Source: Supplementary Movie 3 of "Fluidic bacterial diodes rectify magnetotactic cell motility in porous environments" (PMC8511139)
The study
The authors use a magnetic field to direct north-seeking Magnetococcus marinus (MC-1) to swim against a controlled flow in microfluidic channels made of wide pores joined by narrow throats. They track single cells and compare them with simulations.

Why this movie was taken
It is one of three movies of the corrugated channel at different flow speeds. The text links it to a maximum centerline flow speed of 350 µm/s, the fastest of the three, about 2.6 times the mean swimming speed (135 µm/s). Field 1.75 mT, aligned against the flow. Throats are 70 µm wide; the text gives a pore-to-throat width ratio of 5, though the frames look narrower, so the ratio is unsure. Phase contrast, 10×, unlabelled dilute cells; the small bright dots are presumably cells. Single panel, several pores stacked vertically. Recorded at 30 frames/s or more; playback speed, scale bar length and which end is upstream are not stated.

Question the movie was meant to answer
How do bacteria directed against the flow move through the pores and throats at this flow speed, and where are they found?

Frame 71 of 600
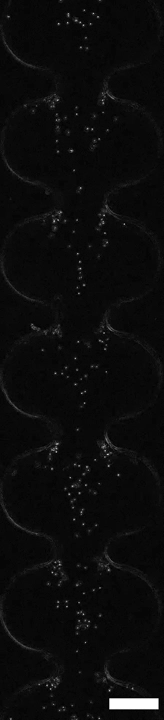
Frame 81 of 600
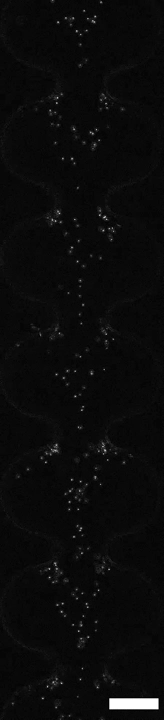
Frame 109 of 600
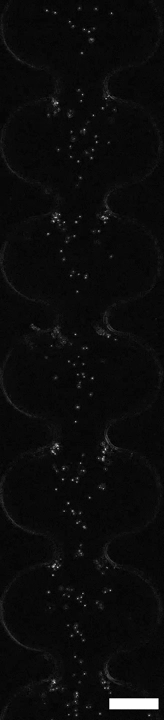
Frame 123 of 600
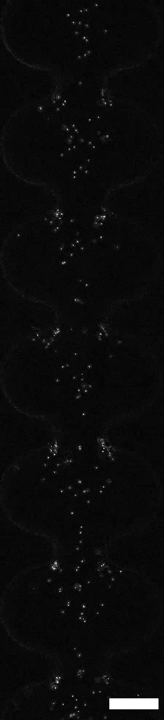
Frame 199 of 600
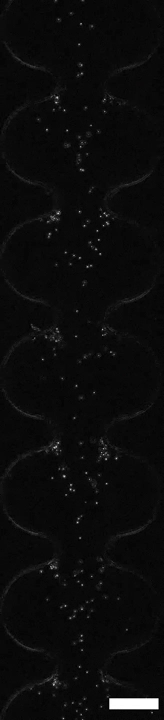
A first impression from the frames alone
Nested circuits of different size raise the question of how cells enter and leave a nominally closed orbit. Seen: single cells leave a cluster's inner edge, sink, turn and climb back to its outer side. Tight circuits (about 25-60 frames) coexist with a wider capture loop in the fifth pore near frame 397, and some cells hang almost still beside the axis. Established: incompressible flow plus a swimming velocity of fixed size and direction is divergence-free, so in an idealised 2D picture cells would follow closed orbits around a stagnation point and could neither accumulate nor be captured from the stream. Inference: the observed capture and dense clusters need something that breaks this conservation, such as wall contact, shear turning the cells away from the field, speed variation, noise or movement in depth. Which one does so is not settled by the movie, and the notes treat the loops only as local force balance.

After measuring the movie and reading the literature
Swimming bacteria loop irregularly beside narrow throats
Magnetic bacteria swimming against a fast flow circle beside each narrow throat in loops that differ from lap to lap, some join from the stream and some leave, and in a simple model of this flow they join only when the cells' headings wobble at random.

What could not be tested comes first. These movies contain no change of noise, shear or wall, so the cause of the exchange rests on a model. I ran no wall-free or three-dimensional simulation.

The bacteria swim up the movie while the flow runs down it. Beside the jet, below both shoulders of each throat, cells sink on the inner side and climb on the outer. Of 1,875 tracks, 90 made more than one full turn and none turned the other way. The slow-flow movie has none in 1,910; the intermediate one has slower loops.

The reader asked whether laps repeat. They do not: half of 52 laps changed radius by 3.3 px or more, at a median radius of 4.8 px, against a median change of 0.14 px for rendered orbits that repeat exactly. Nor do they shrink on average. Of 213 resolved entries through a throat, 39 were captured; 194 more were unresolved and some of the 39 may already have been looping. Twenty-one tracks were followed out of a loop.

A fixed heading is the wrong premise here: near the throat, shear turns cells at least as strongly as the field restores them. I solved the pore flow and ran the paper's equations with terms switched off. At this flow speed, shear and field without noise captured none in five runs of 1,214 to 2,596 passages, although walls were present. Noise at the published values captured about 8.5 to 14%. At the intermediate flow the model traps cells without noise. Noise is therefore the likeliest way in and out at the fast flow only.

The published parameters do not reproduce the crowding in my solver: 16% of cells off-axis against 65%, with no dense cluster. Four times stronger alignment and three times more noise reproduce off-axis fraction, capture and lap statistics, but as the closest of ten hand-chosen settings. The cluster then lies too near the axis, and the intermediate movie fits less well. Without noise that setting gives shrinking, attracting loops, which the cells do not visibly show. Depth and walls stay open.

The paper already reports the loops, calls the exchange 'stochastic catch-and-release', and models torque and noise. It also simulates weaker fields. I found no lap statistics or separation of noise, shear and walls in what I read; Supplementary Figs 1-3 were not viewed. The nearest other paper opened concerns time-periodic vortices. The puzzle is mostly answered in the source.

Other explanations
1. Wall contact breaks conservation, as main agent: about 15%. For: clusters sit at the shoulder, about as far from the axis as the apparent throat wall; the best-matching setting has the most wall contact, 2.6% of off-axis steps; noise without shear gives about 10% wall contact. Against: noise-free shear runs had walls and captured nothing at 2.6; other runs in a check touch walls in 0.1-0.9% of off-axis steps.
2. Speed differences: about 5% as transfer agent. Against: 0 captures of 1,214 and 2,391 passages with shear and speed spread but no noise. For: at flow/swim 1.8 some cells are recaptured without noise when speeds differ (19 events), and 14% of cells stayed put at 2.6.
3. Depth: about 20% as an important contributor. The channel is 110 um deep and flow must be slower near floor and ceiling. Loop and jet cells have similar brightness (45 vs 47) and brightness barely tracks loop extent (rho=-0.12, p=0.002), but this cue was not validated. A crude depth model left 44% of cells staying put but made no dense off-axis cluster.
4. Closed fixed-heading orbits: under 3%. Laps do not repeat (52 laps). Throat-wall vorticity is 2.1 in scaled units, so the shear turning (about 2.7) exceeds Delta=1.25.
5. Tracking swaps: under 10% as the whole cause of irregular laps; rendered controls in a check, though real clusters may be harder.
6. Unsteady flow: about 3%, not tested; pressure-controlled, Re<=0.05.

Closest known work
PMC8511139 (opened; the source): the same loops, catch-and-release, and a model with torque and noise. What is left: lap-to-lap statistics, capture per passage, and a model test with terms switched off.
PMC9728977 (opened, passages): nearest other paper. Langevin swimmers in 2D vortices, some spiralling outward and some trapped by limit cycles. Differs: time-periodic vortices, no magnetic torque, no throat.
PMC8989315 (search abstract only): swimmers with an aligning torque cluster in particular flow regions; turbulent flow, no pores.
PMC12440351 and PMC12045620 (search abstracts only): magnetotactic bacteria in pore networks; no loops against a flow in the abstracts.
The source's ref. 18 (flow focusing of magnetotactic bacteria) was searched for and not found in the open collection.

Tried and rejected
First release counter gave 0, replaced by a looser one. Lap statistics at the published parameters about a centre set by eye gave about -7 px per lap on 48 laps, and 27 laps from loop-seeded cells gave +0.75, SD 9.65, correlation -0.07; neither resembles the movie. Fixed-heading and noise-without-shear 'captures' in a check are mostly cells orbiting across the throat line, so they were not used. Other settings at 2.6 that did not match: capture 2% (Delta 5, Dr 0.032), 6% (2.5, 0.032) and 63% (5, 0.3). Speed spread and a crude depth model did not restore the clusters. Spot brightness as a depth cue was uninformative. Scale bar not used. Divergence of the cell-velocity field not computed. Bead movies showed no comparable loops to count.

